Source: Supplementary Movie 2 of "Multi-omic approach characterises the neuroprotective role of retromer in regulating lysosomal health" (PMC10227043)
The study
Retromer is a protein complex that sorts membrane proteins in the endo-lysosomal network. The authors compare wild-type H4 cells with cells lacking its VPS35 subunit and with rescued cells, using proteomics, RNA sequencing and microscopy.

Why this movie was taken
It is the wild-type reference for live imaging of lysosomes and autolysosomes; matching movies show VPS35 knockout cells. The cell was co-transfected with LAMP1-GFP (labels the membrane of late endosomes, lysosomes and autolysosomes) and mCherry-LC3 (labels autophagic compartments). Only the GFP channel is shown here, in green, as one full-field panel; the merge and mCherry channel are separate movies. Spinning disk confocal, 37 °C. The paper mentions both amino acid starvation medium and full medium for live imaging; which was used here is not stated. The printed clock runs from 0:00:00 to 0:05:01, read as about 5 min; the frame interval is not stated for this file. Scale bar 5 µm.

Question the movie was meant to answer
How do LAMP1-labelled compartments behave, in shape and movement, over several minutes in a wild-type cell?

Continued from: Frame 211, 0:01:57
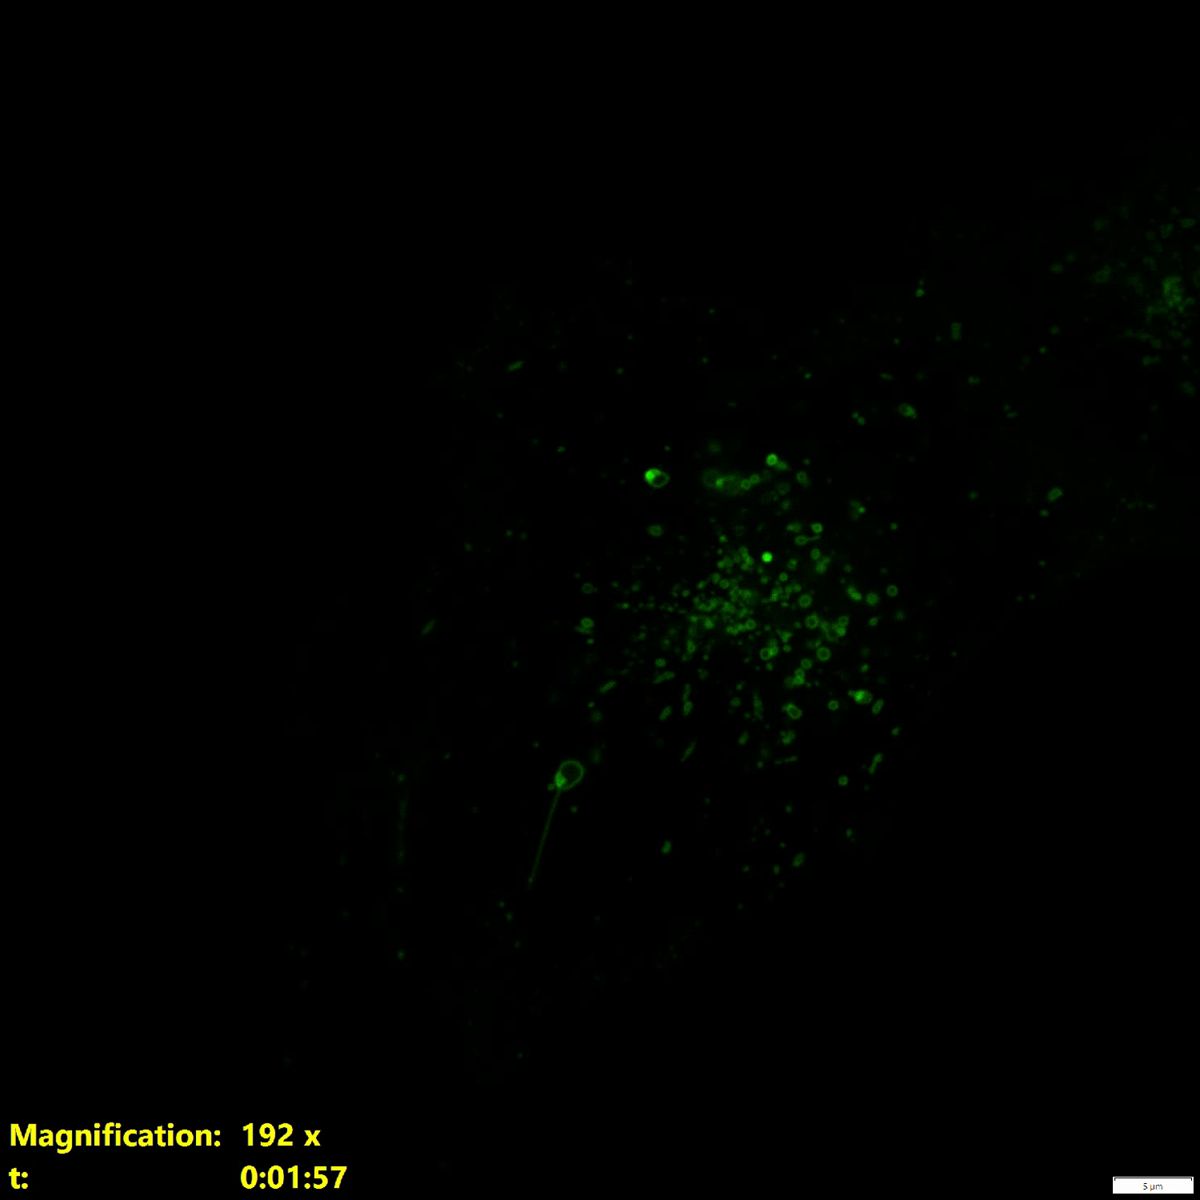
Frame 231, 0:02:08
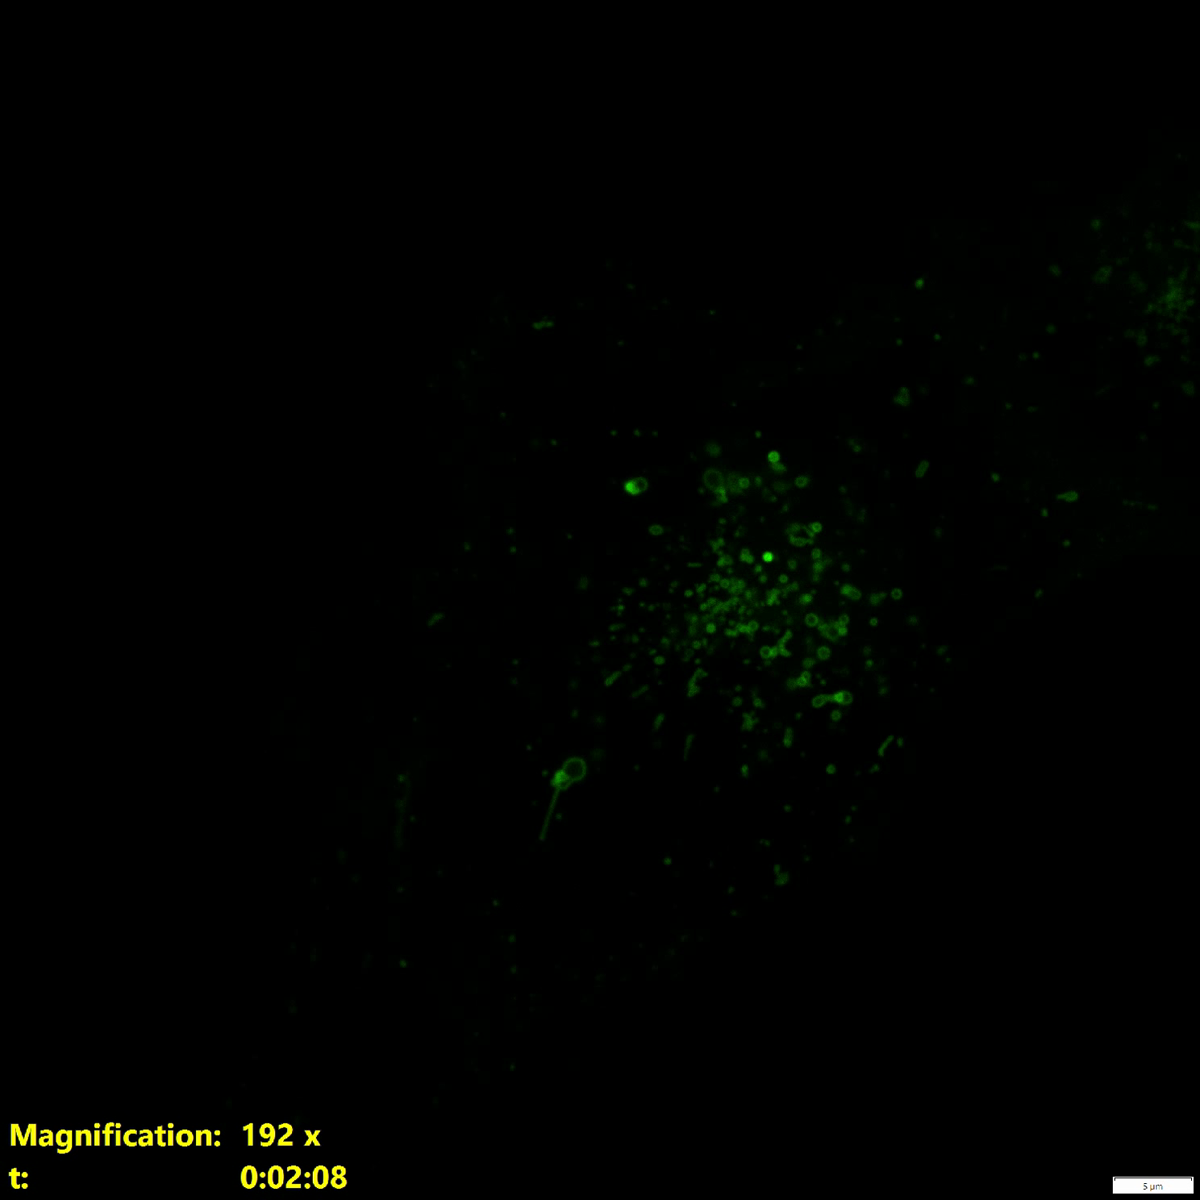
The wild-type cell pulls the large vesicle's tubule out again, then loses most of it in the largest retraction so far. The tubule grows from about 6 to between 8.5 and 9 µm by 2:05, near 0.3 µm/s, then holds. Between 2:07 and 2:08 it shortens to about 3.5 µm, several times faster than it grew. Slow, motor-like pulling followed by elastic recoil after the tip detaches fits best. Scission is possible, but no free segment of the missing length lies along the old path. As the tubule collapses, the vesicle rounds up and the neck bulb becomes larger and more distinct, which supports relaxed pull with returning membrane gathering there.

At the cluster's outer edge, a ring moves about 1.5 µm toward the bright compartment and joins it as a dumbbell about 2.5 µm long. Docking or early fusion could produce this; merging of lumens is not resolved.

The capped vesicle drifts about 1.4 µm outward, half of it in the last second, while its cap turns around the body and stays attached.

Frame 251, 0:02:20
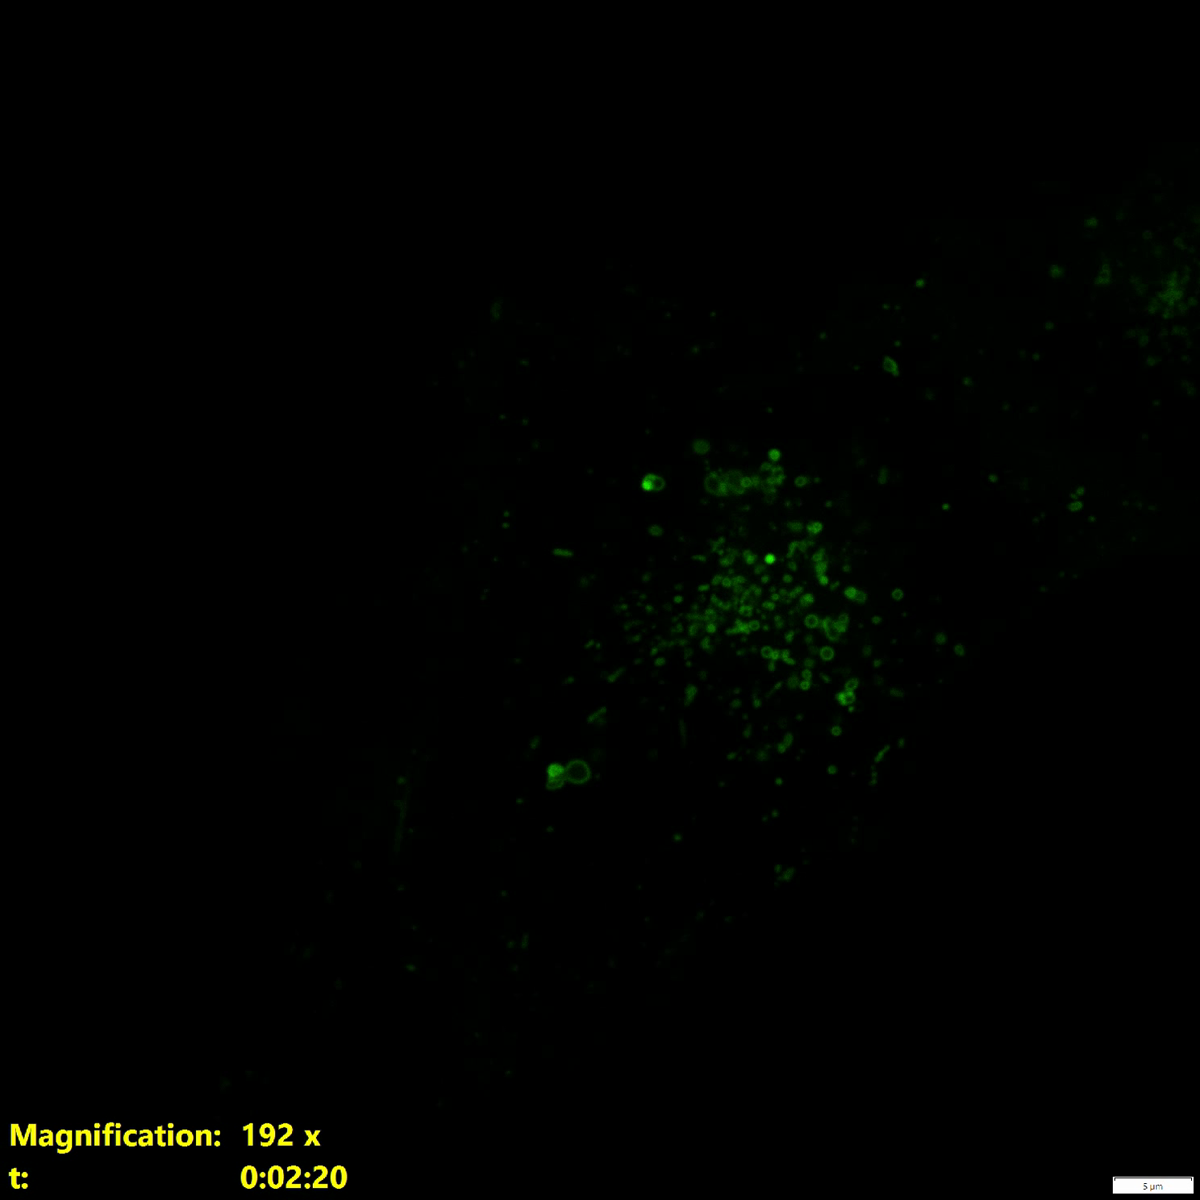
The wild-type cell takes back the last of the large vesicle's tubule, completing the retraction. The tubule shortens from about 3.5 to 3 µm by 2:12, is a stub near 1 µm at 2:14, and is gone by 2:18. It is slower than the recoil just before, as if residual pull or drag held it briefly. A spot lies near the former tip at 2:14, but similar spots were already nearby, so scission remains unproven. The neck bulb persists as a bright, lobed body about 1 µm across. It could be gathered membrane, but outlasting the tubule makes a docked lysosome more plausible than before.

At the cluster's outer edge, the dumbbell shortens into a compact body by 2:14, then looks like a bright spot beside a small ring. Overlap or rotation fits better than stable fusion.

On the cell's peripheral side, a rod probably waits until 2:10, then runs about 9 µm inward, initially above 1 µm/s, consistent with dynein engaging. The capped vesicle drifts 1 µm inward, cap trailing.

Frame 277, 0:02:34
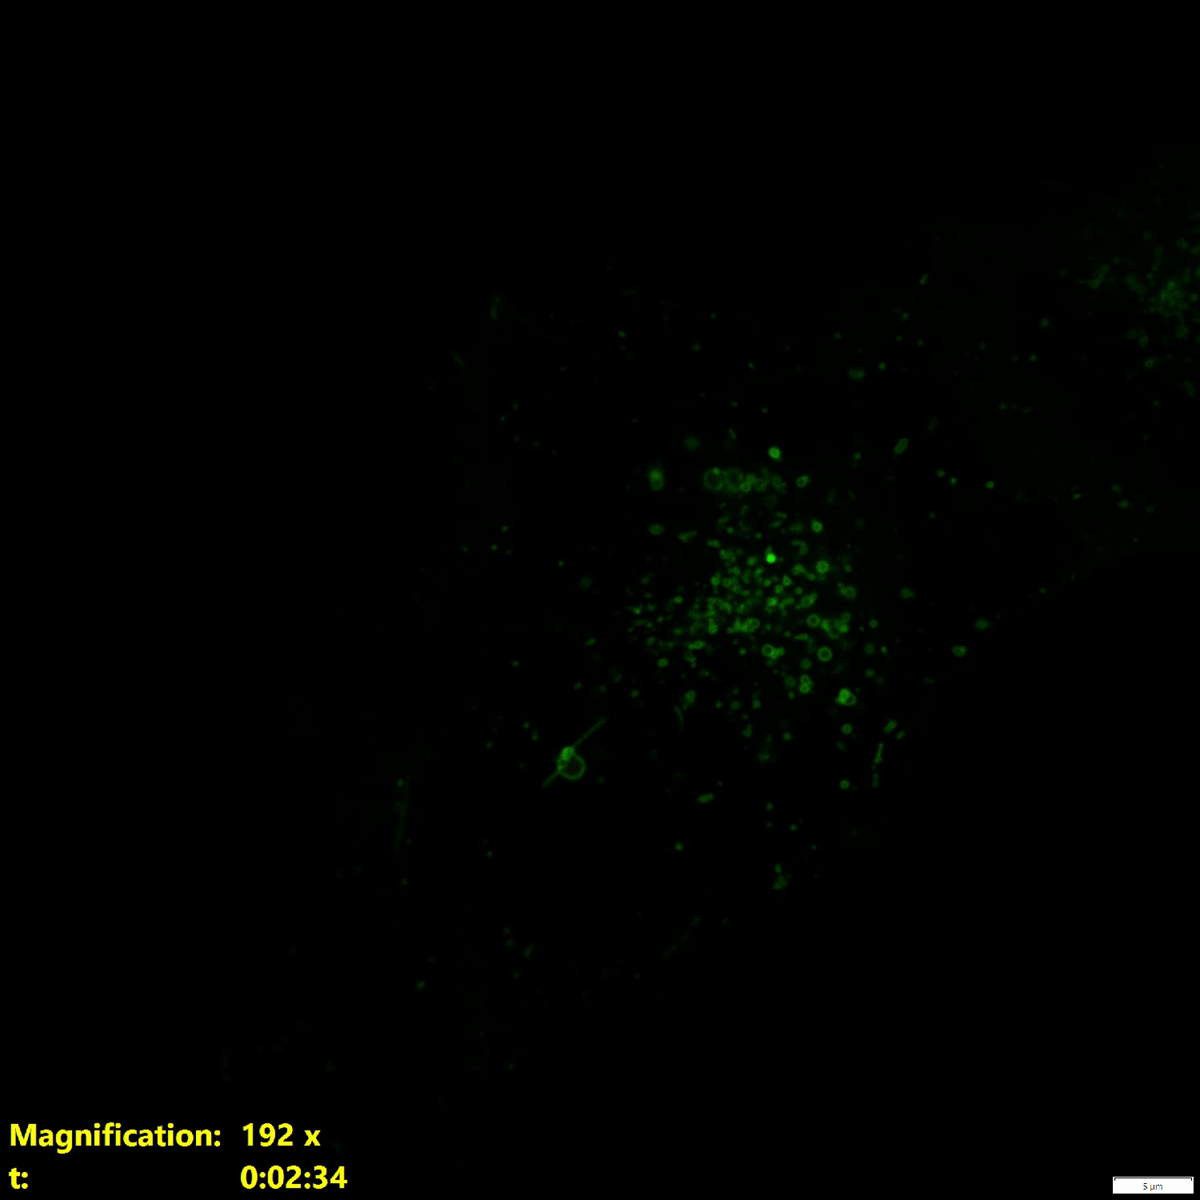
The wild-type cell starts tubulating again from the large vesicle's neck region, now on two sides. A short arm of about 1 µm points away from the cluster by 2:25. On the other side, a short LAMP1-positive rod moves in from near the cluster and reaches the bulb at about 2:24, then turns back. A thin arm now links the bulb to this bright spot and lengthens to about 2 µm behind it. After about 2:30 the spot runs ahead toward the cluster near 0.7 µm/s and parts from the arm's end. By 2:34 the arms measure about 2 and 3 µm. Contact with a passing lysosome, followed by a dynein-like pull, probably drew the inward arm; whether the two exchanged membrane is not resolved.

The bulb shifts around the vesicle and becomes smaller and elongated, which suggests it supplies membrane. That weakens my preference for a separate docked lysosome, although a docked lysosome could itself tubulate.

A rod on the cluster's peripheral side continues inward by about 5 µm, near 0.6 µm/s, then dims into the cluster's edge. The capped vesicle dims and blurs in place, probably leaving focus, while most of the cluster stays anchored.

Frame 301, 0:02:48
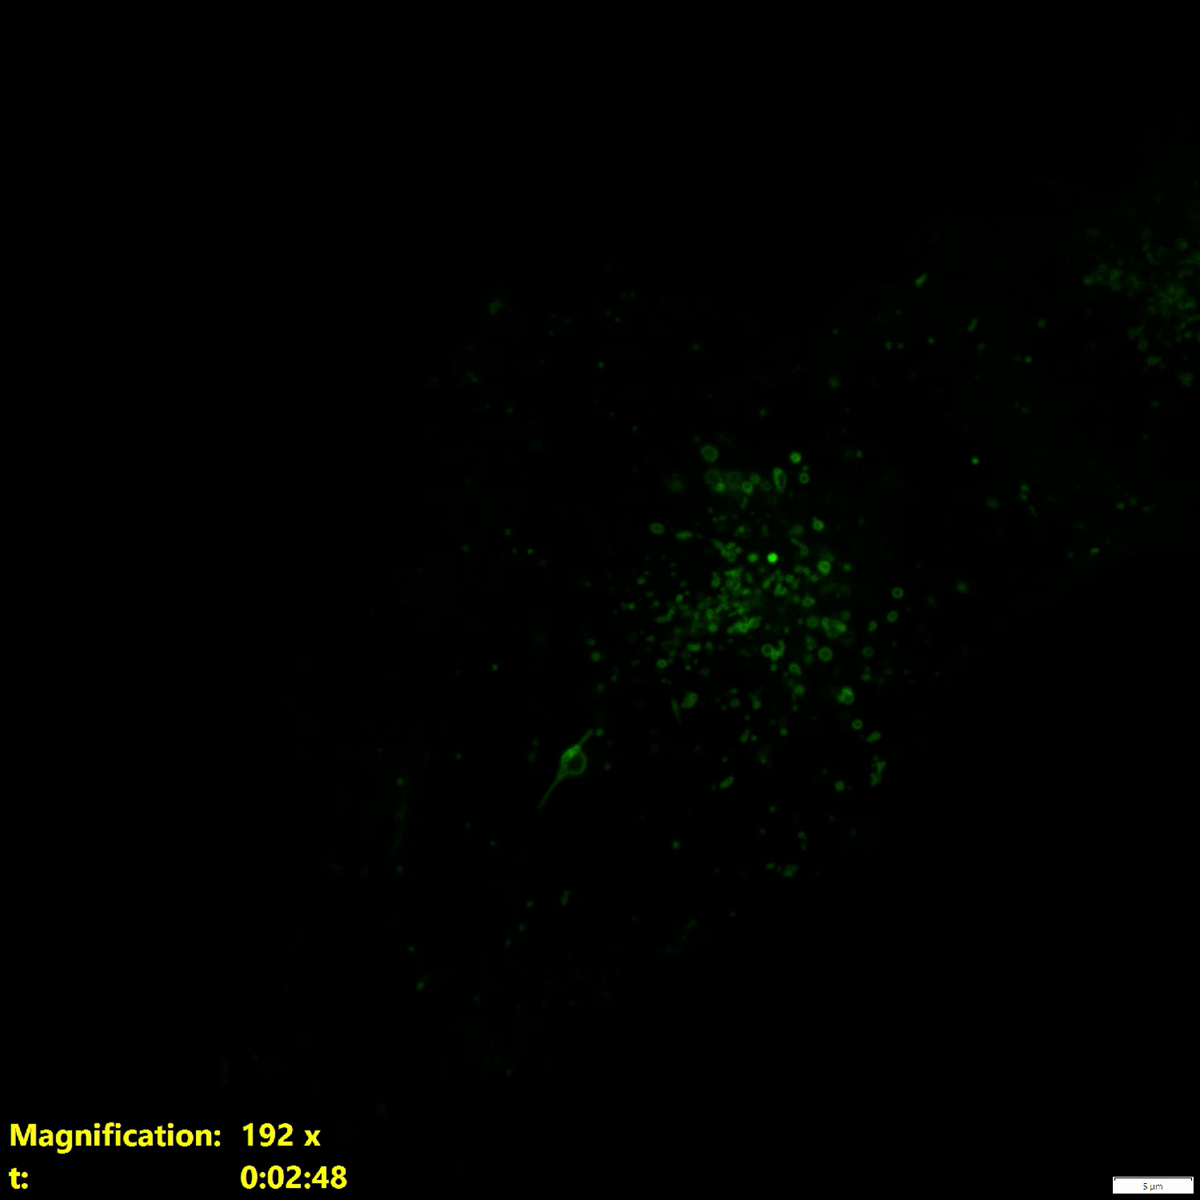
The wild-type cell keeps pulling the large vesicle from two sides, then loses much of the pull toward the cluster. The inward arm lengthens from about 3 to 4.5–5 µm by 2:41, then thins and fades before shortening to under 2 µm by 2:48, mostly in the last few seconds. The outward arm grows gradually, reaching roughly 4 µm from the former bulb. The vesicle stretches into a lemon shape along the shared axis and the bulb merges into its contour, which supports membrane being drawn into both arms and further weakens the docked-lysosome reading. The inward motor probably let go while the outward one held. A spot that lay on the inward arm from about 2:41 now sits near its shortened tip; it may be a released piece or a passing lysosome, as no break is resolved.

Above the cluster, a bright ring waits until 2:43, then jumps about 1.5 µm sideways within 2 s and slows, consistent with brief motor engagement. The brightest clustered compartment stays anchored.

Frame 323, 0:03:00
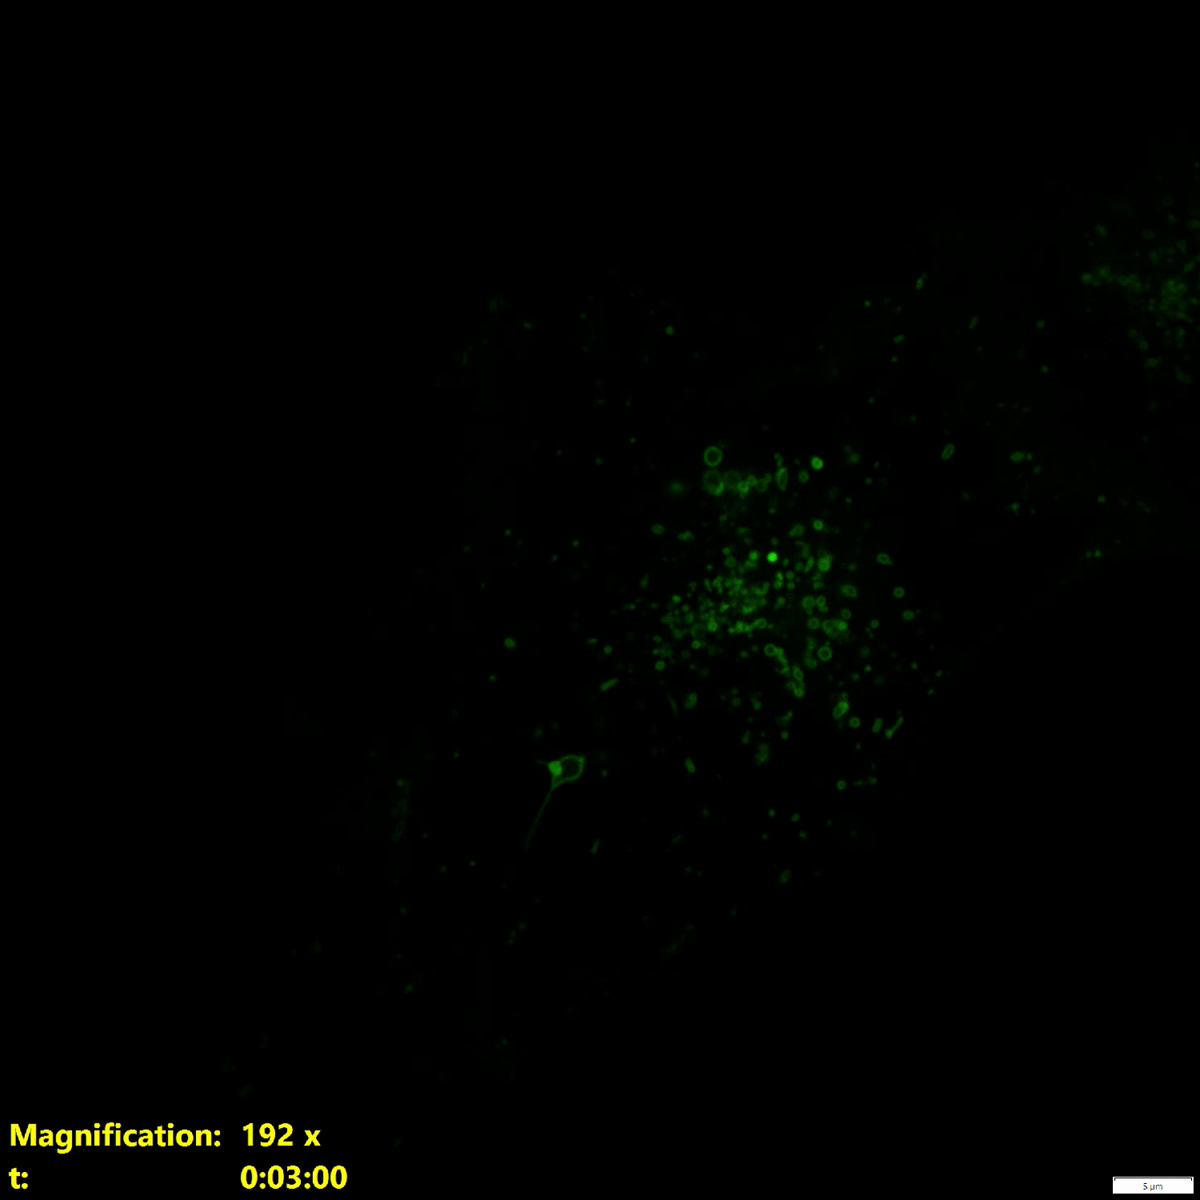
The wild-type cell ends the two-sided pull on the large vesicle and leaves the outward tubule dominant. The remaining inward arm is almost gone by 2:52, while the outward tip advances about 2 µm by 2:54, near 0.4 µm/s, then nearly holds. The tubule now reaches about 5 µm from a bright LAMP1-rich bulb that has re-formed at its base. The bulb's return as the inward arm collapses fits recovered membrane collecting there, although vesicle rotation could contribute. From about 2:56 a short spur, under 1 µm, also leaves the bulb, perhaps another site of motor attachment. No scission is resolved.

At the cluster's outer edge, the forked compartment probably moves 2 to 3 µm along the edge, mostly before 2:56, and becomes a rod with swollen ends. Pulling along a track could stretch it, but touching lysosomes would look similar. Above the cluster, a bright compartment waits until about 2:54, then moves over 1 µm sideways. The brightest clustered compartment stays anchored.

